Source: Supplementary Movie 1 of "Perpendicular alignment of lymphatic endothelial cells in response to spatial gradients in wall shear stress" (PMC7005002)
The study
The authors grow human lymphatic microvascular endothelial cells (HLMVECs) in microfluidic channels with a sharp constriction, which makes wall shear stress vary steeply over a short distance, as it is thought to do where lymphatic valves form. They test how the cells respond to such spatial gradients.

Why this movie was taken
It is the basic live record of cells under flow at the constriction; no siRNA treatment is mentioned for it. Near-confluent HLMVECs on the gelatin-coated channel floor are filmed in brightfield through a low-power objective. There is no fluorescent marker; the paper's brightfield movies were bandpass filtered. The angular structure at the bottom edge is the tip of the constriction. Steady flow runs from left to right. Calculated shear stress peaks at about 50 dyn/cm² near the tip and is 22 dyn/cm² in the middle of the constriction. The single panel has 29 frames, with a printed clock from 00:00 to 24:02 h (about 52 min per frame if evenly spaced). Scale bar 100 µm.

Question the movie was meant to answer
Do the shape, orientation or position of the cells change during 24 h of flow, and does this depend on where they are relative to the constriction tip?

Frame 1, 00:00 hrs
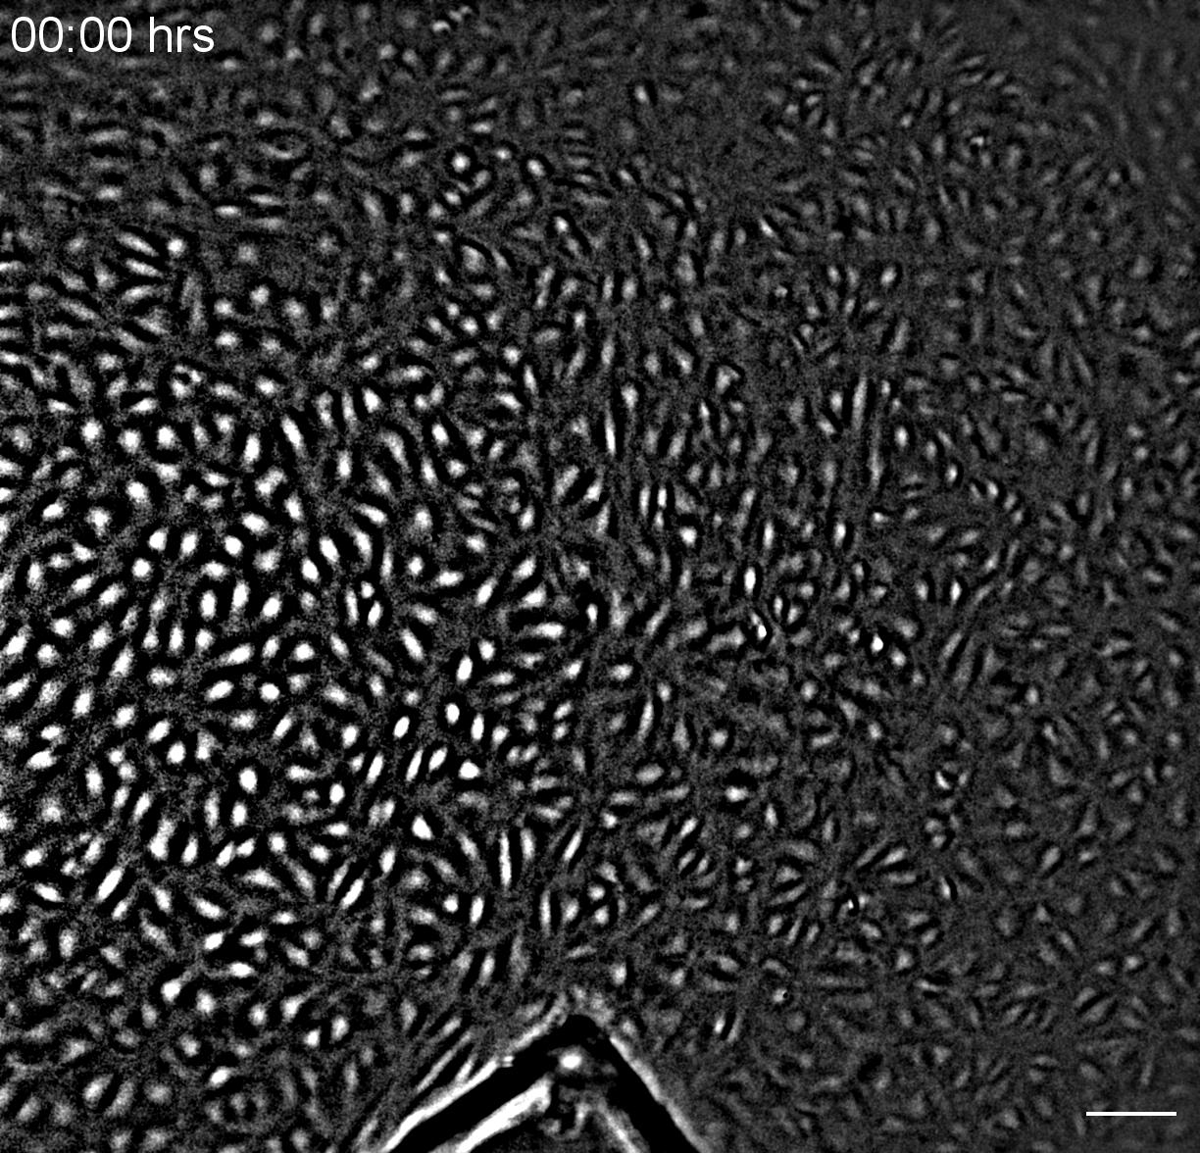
Human lymphatic microvascular endothelial cells form a near-continuous sheet on the gelatin-coated floor, and at time zero they carry no clear imprint of the flow. In unlabelled, bandpass-filtered brightfield, each short oval is probably the thick, nucleus-containing centre of one cell. The thin margins and junctions are unresolved, so true cell outlines can't be read. The ovals are mostly stubby; neighbours share an axis in small patches, but these patches point in many directions, as expected when a static monolayer packs by local crowding. A few cells beside the upstream wall of the constriction lie along it, perhaps guided by the edge. Cells occupy both sides of the tip, and their weaker contrast downstream is probably optical, so it should not be read as lower density.

In other work, endothelial cells sense shear through junctional complexes (PECAM-1, VE-cadherin, VEGF receptors), ion channels such as Piezo1 and the glycocalyx, then remodel actin and junctions to elongate, reorient or migrate. That response depends on shear magnitude and, possibly, its spatial gradient. Here, shear climbs to about 50 dyn/cm² near the tip against 22 mid-constriction, so neighbouring groups of cells receive different inputs. The test is whether they reorient or redistribute according to position.

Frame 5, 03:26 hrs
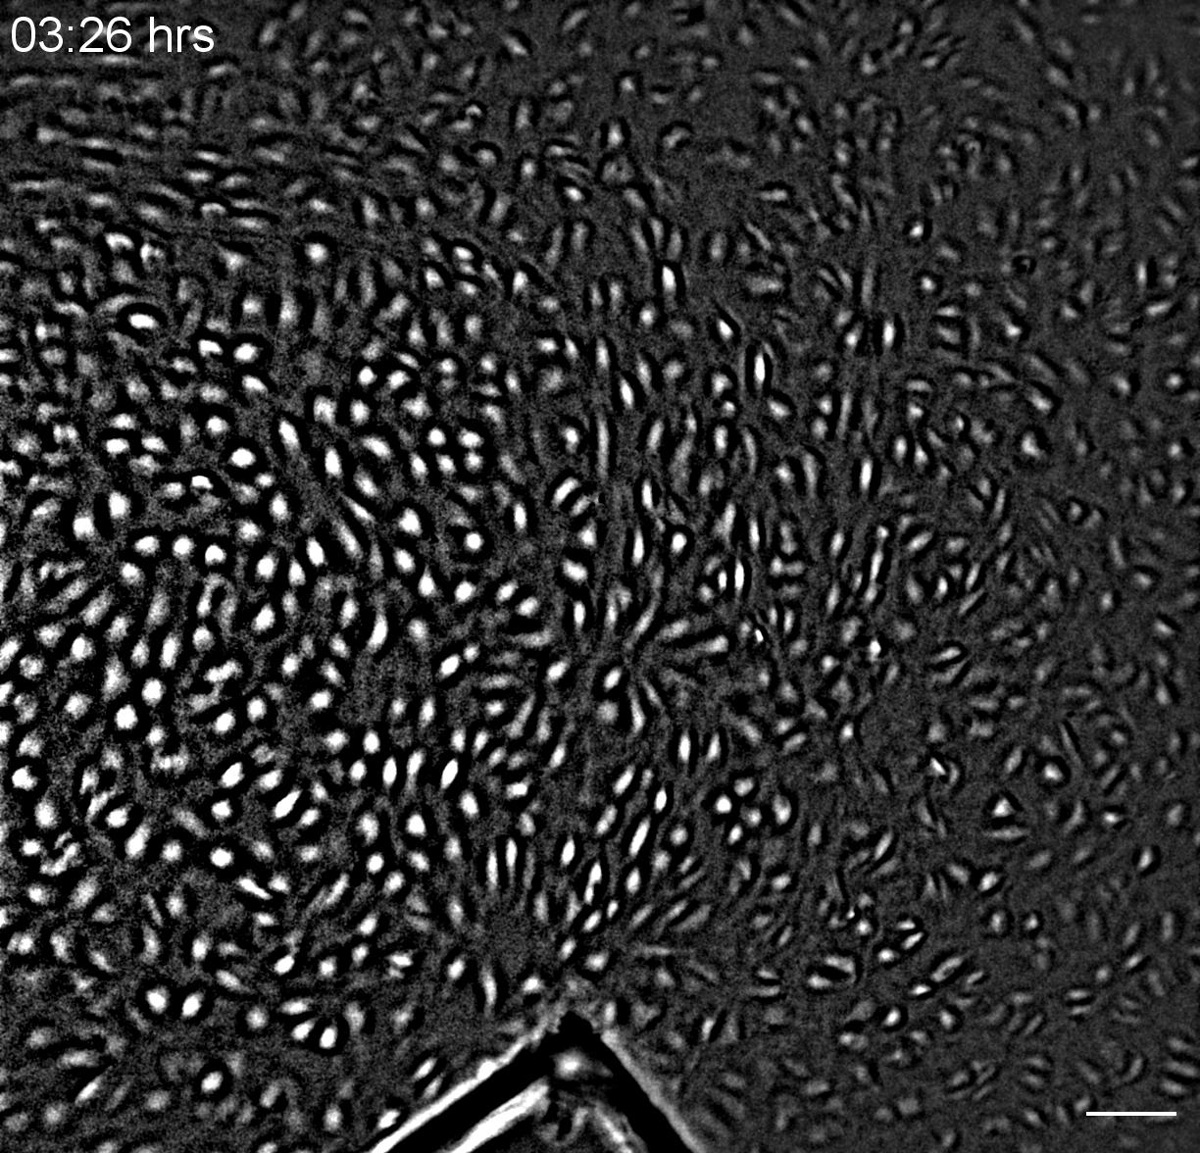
The monolayer has begun to move, and as a sheet it creeps against the flow. Measured from the constriction wall, about seven in ten tracked centres have shifted upstream by more than 5 µm in 3.4 h (median about 9 µm), on both sides of the tip, and few have gone downstream. Drag would carry them the other way, so active crawling is likely; in other work, confluent lymphatic endothelial cells in a shear gradient also migrate against the flow (PMC13731646).

The cells have not yet adopted a common axis. Just above and slightly downstream of the tip, where shear is near its peak, a group has elongated centres, mostly slanting downstream and away from the tip. The floor immediately upstream of the tip and along its wall carries fewer distinct centres than at the start. Cells may have moved out, spread thinner or detached; without junctions I can't separate these. Upstream and far from the tip, most elongated centres lie nearer the flow axis, as they did at the start, whereas the mid-field keeps its transverse band and many upstream centres remain round. Small sparse patches open between neighbours, so the shared movement is not perfectly even.

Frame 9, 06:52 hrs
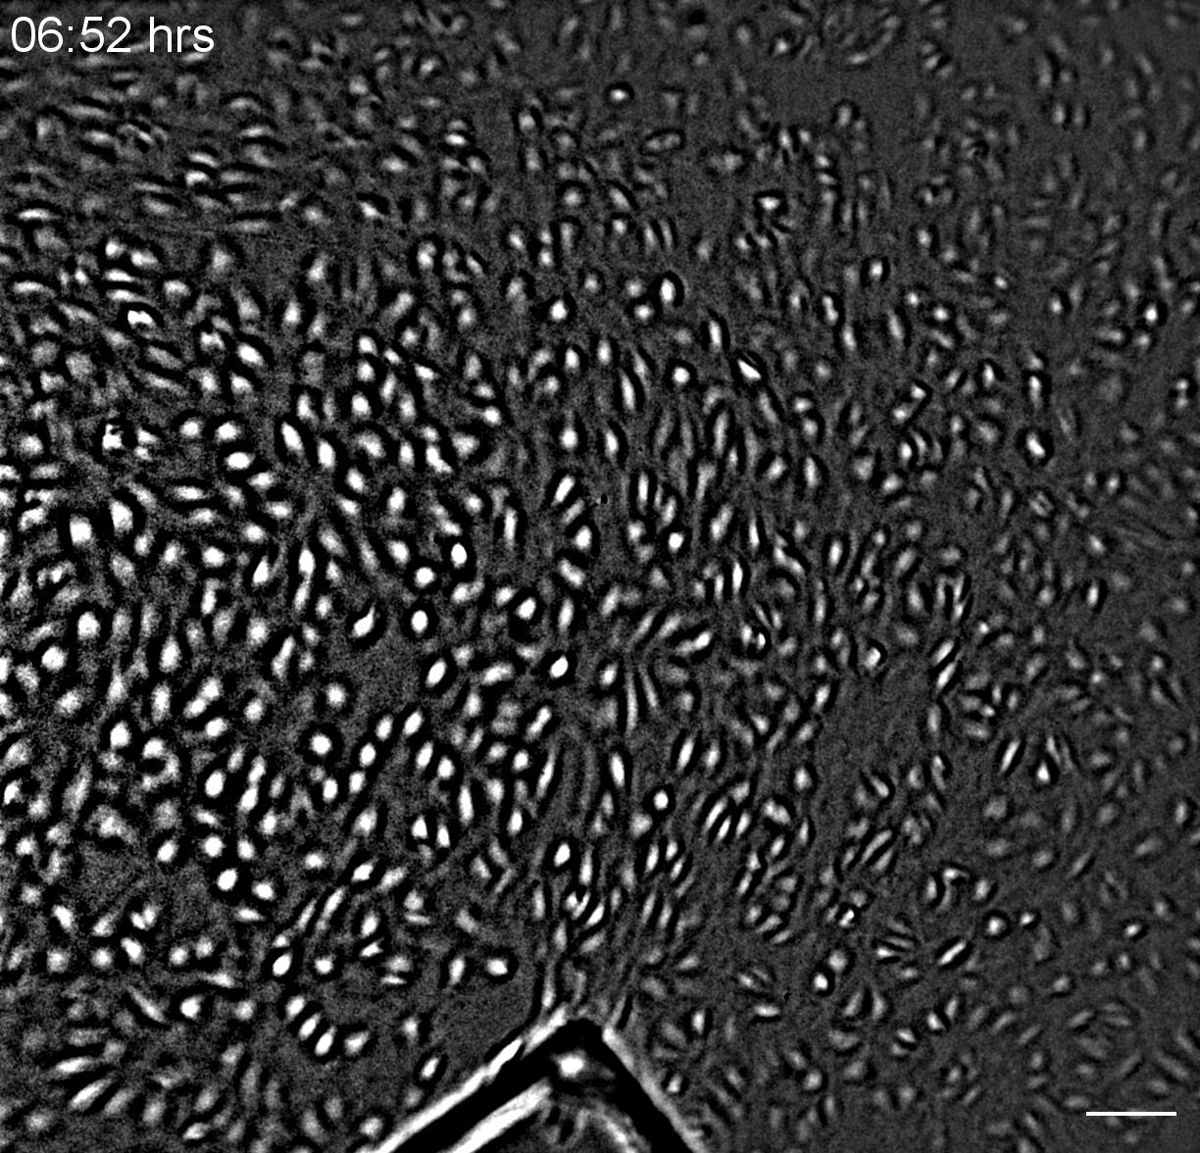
The cells strengthen local order, and near the tip that order runs across the flow rather than along it. The elongated centres just above and downstream of the tip persist, and many now stand steep to the main stream; few there still lie along it. Along the apex, a few very elongated centres hug the tip itself. Farther upstream, a group slants roughly parallel to the constriction wall, so orientation differs with position. About half the mid-field centres were transverse from the start, so not all of this order can be credited to shear. In other work, dermal lymphatic endothelial cells align with flow best at only 4-6 dyn/cm² (PMC4337723), so shear here may lie well above the range that favours parallel alignment.

Centres are also redistributing. An upstream patch, already starting to open at 3.4 h, reaches about 80 µm across; another thins nearer the inlet. That slow opening favours cells moving apart over sudden detachment, though thin cytoplasm may still cover the floor. Meanwhile the sheet as a whole keeps creeping upstream, by a further 8 µm or so. Probably cells crawl against the flow together while actin and junctional tension let gaps open where neighbours part.

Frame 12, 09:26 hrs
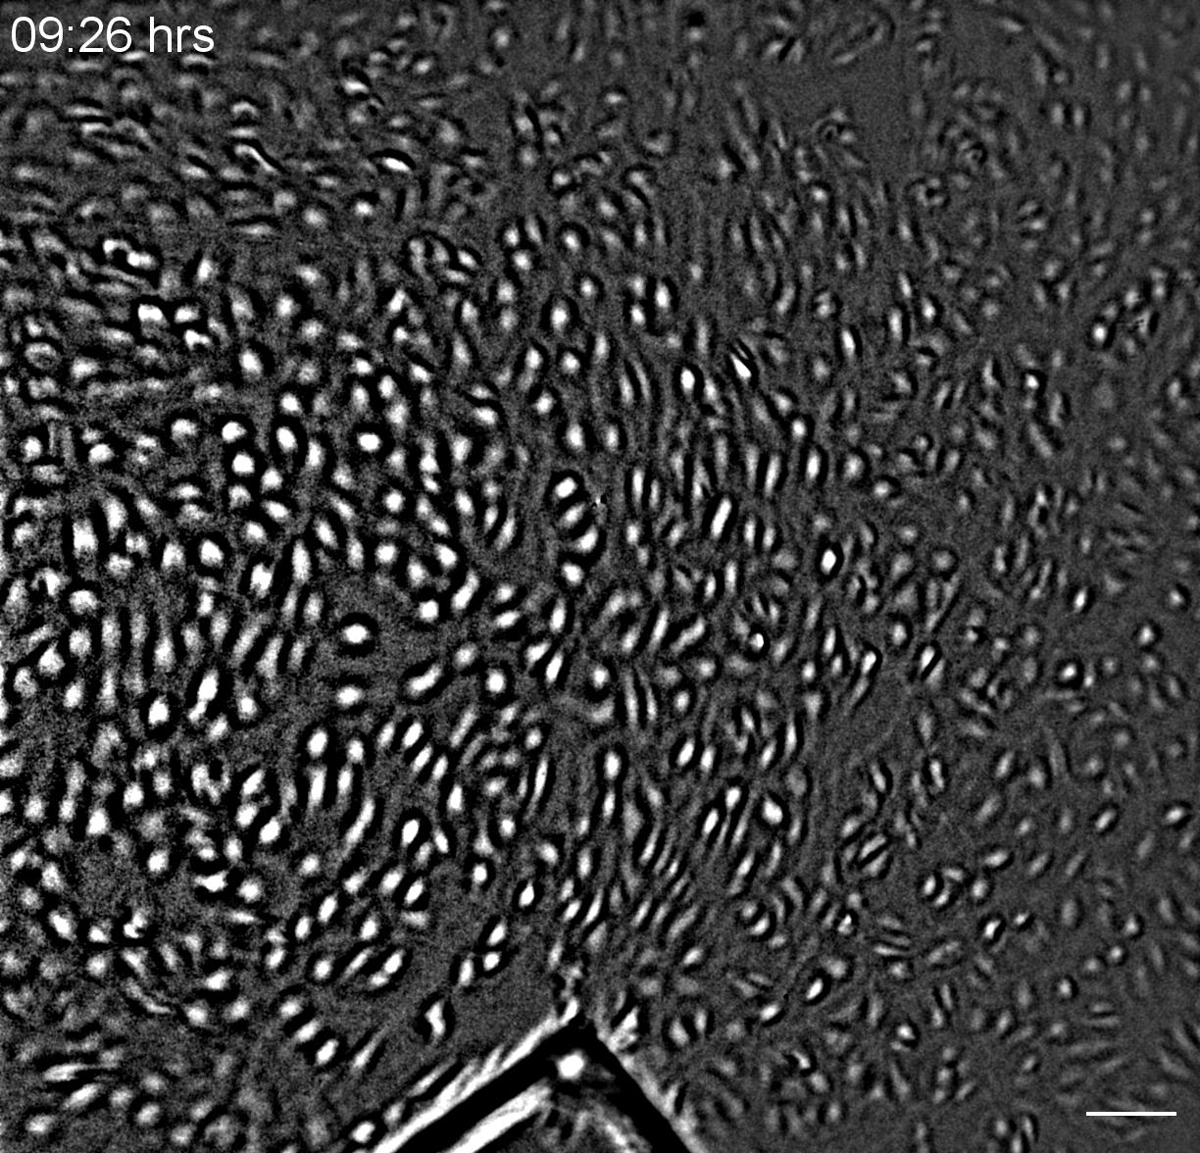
The monolayer keeps exchanging neighbours and building cross-flow order, with no shared axis along the flow. Near the tip, elongated centres stay steep or slanted to the main stream, and above it about seven in ten elongated centres now lie within 30° of perpendicular. Well upstream, a row of parallel centres has also become longer and sharper across the flow. That weakens a reading in which cross-flow order arises only at peak shear; crowding and mechanical coupling between neighbours probably contribute. Closer to the upstream wall, centres slant together roughly along it.

The upstream patch seen earlier is changing shape rather than simply widening. One rounded centre holds its place and becomes isolated, while a cell on the downstream side lengthens and shifts about 10 µm upstream into the space, more than the sheet's median creep of about 4 µm. This is movement against the flow, so active crawling or pulling by neighbours fits better than drag. A similar patch well downstream of the tip, open by about 5 h, has partly narrowed. The floor beside the upstream wall stays sparse close to the tip, although thin cytoplasm could still cover it.

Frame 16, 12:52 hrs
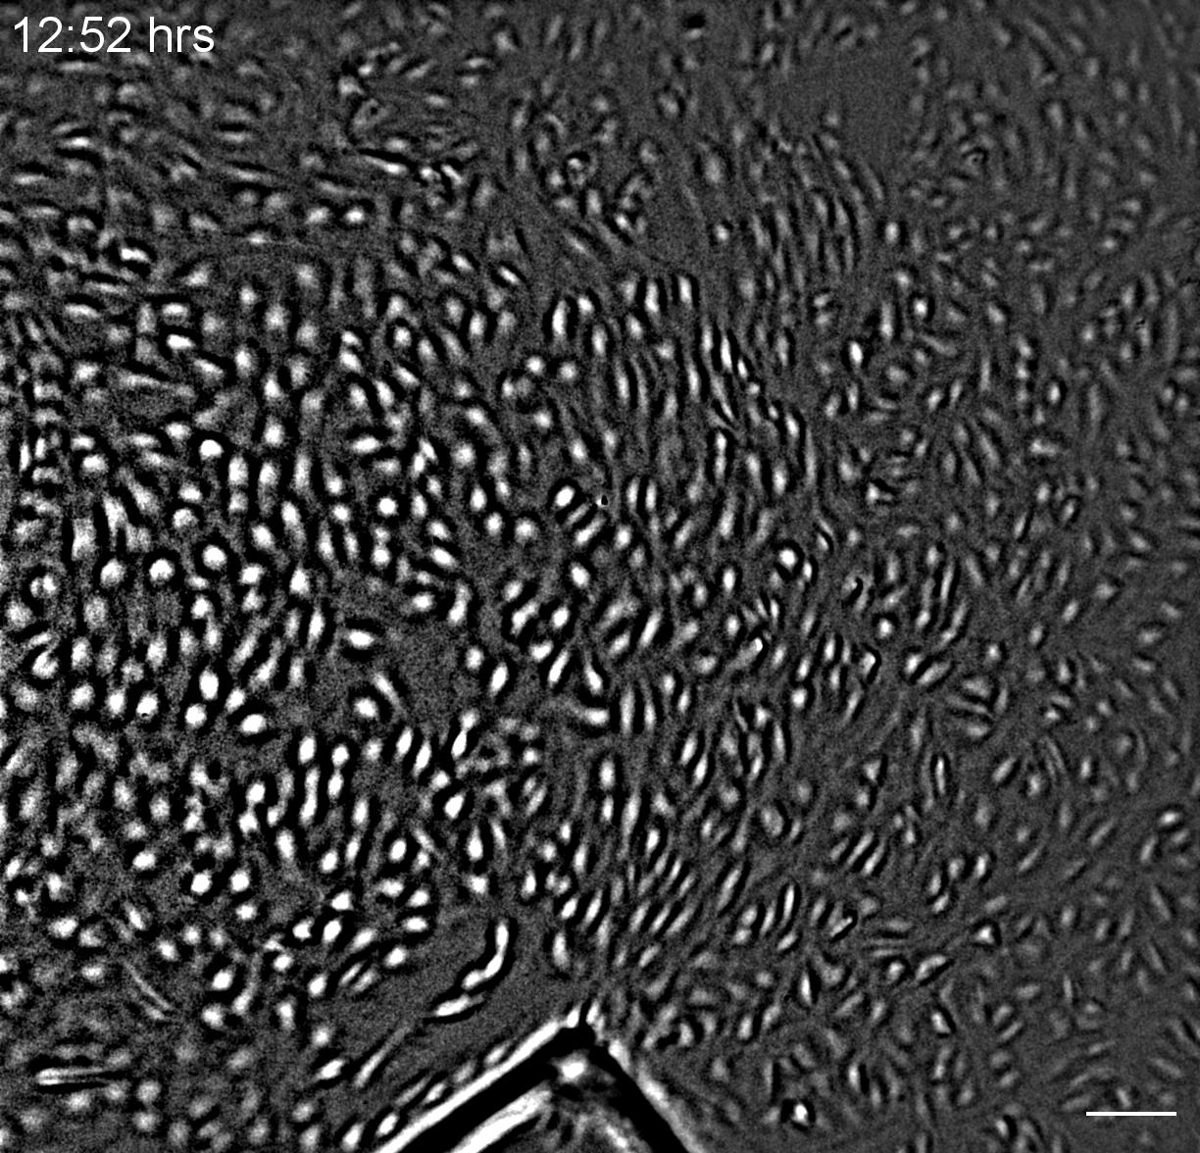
The monolayer extends its cross-flow order without adopting one common axis. Just above and downstream of the tip, slender centres now pack in nearly parallel ranks that slant steeply across the main stream. Similar ranks sharpen far from the tip, above mid-field, while centres farther upstream there stay nearer the flow axis. Orientation therefore depends on position, but not simply on peak shear; a response to shear gradients, spread by neighbour coupling, is plausible though untested here.

At the upstream patch, the cell that was lengthening rounds briefly, elongates across the flow and moves nearly 50 µm upstream, fastest in the first two hours, until it meets a neighbour. The sheet around it creeps only about 5 µm the same way. With no clear daughter pair, this looks more like retraction and crawling than division. It leaves space behind it, so the patch shifts downstream, while the isolated round centre lengthens along the flow.

Beside the upstream wall, separate centres join into a curved end-to-end file bordering the still-sparse floor, perhaps a cell margin under tension.

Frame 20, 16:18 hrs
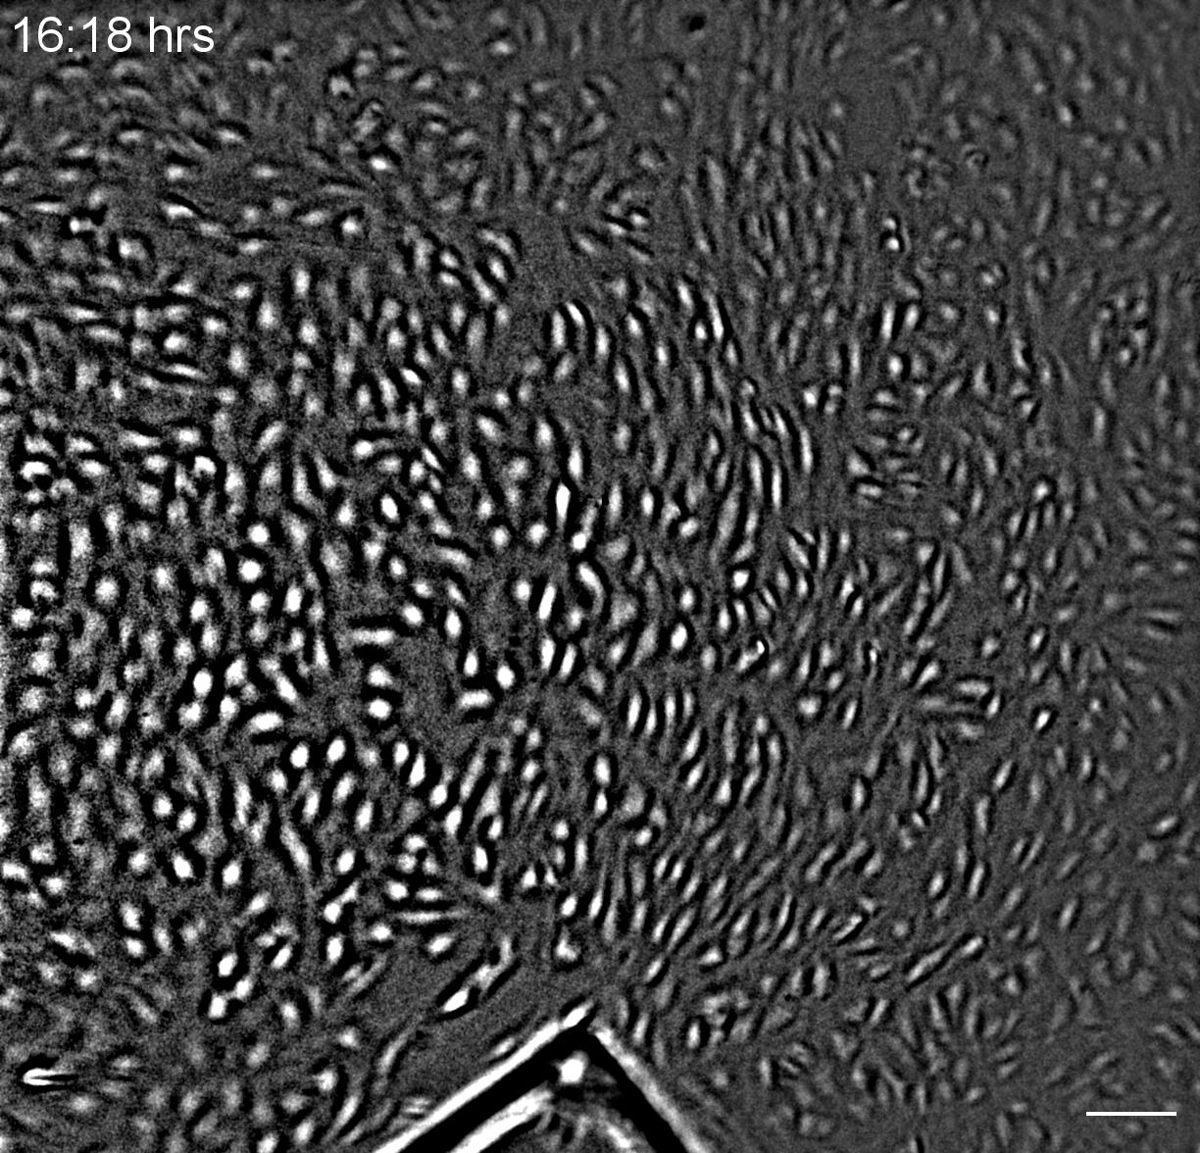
The monolayer is still gaining cross-flow order, which now spreads clearly upstream. The steep, slanted ranks above and downstream of the tip persist and become more parallel. Between those ranks and the upstream cells, where centres had been shorter and more mixed, nearly eight in ten elongated centres now lie close to perpendicular, against about six in ten at 12:52. This would be expected if neighbours pass on alignment through junctions, though a direct response to local shear remains possible. The sheet's upstream creep has slowed to about 2 µm over the interval, so turning in place now outweighs travel.

At the upstream patch, the cell that crawled against the flow rounds up beside its neighbour within the first hour, and the pair then barely moves. Both centres were present beforehand, so this is not division. The next cell lengthens along the flow, and a downstream rim cell turns to lie along it. The patch stays open, suggesting weak closure or sustained tension.

Near the upstream wall, the curved file shortens and kinks but still holds end to end beside the sparse floor, with a small flow-aligned stack behind it. A tensed margin therefore remains possible.

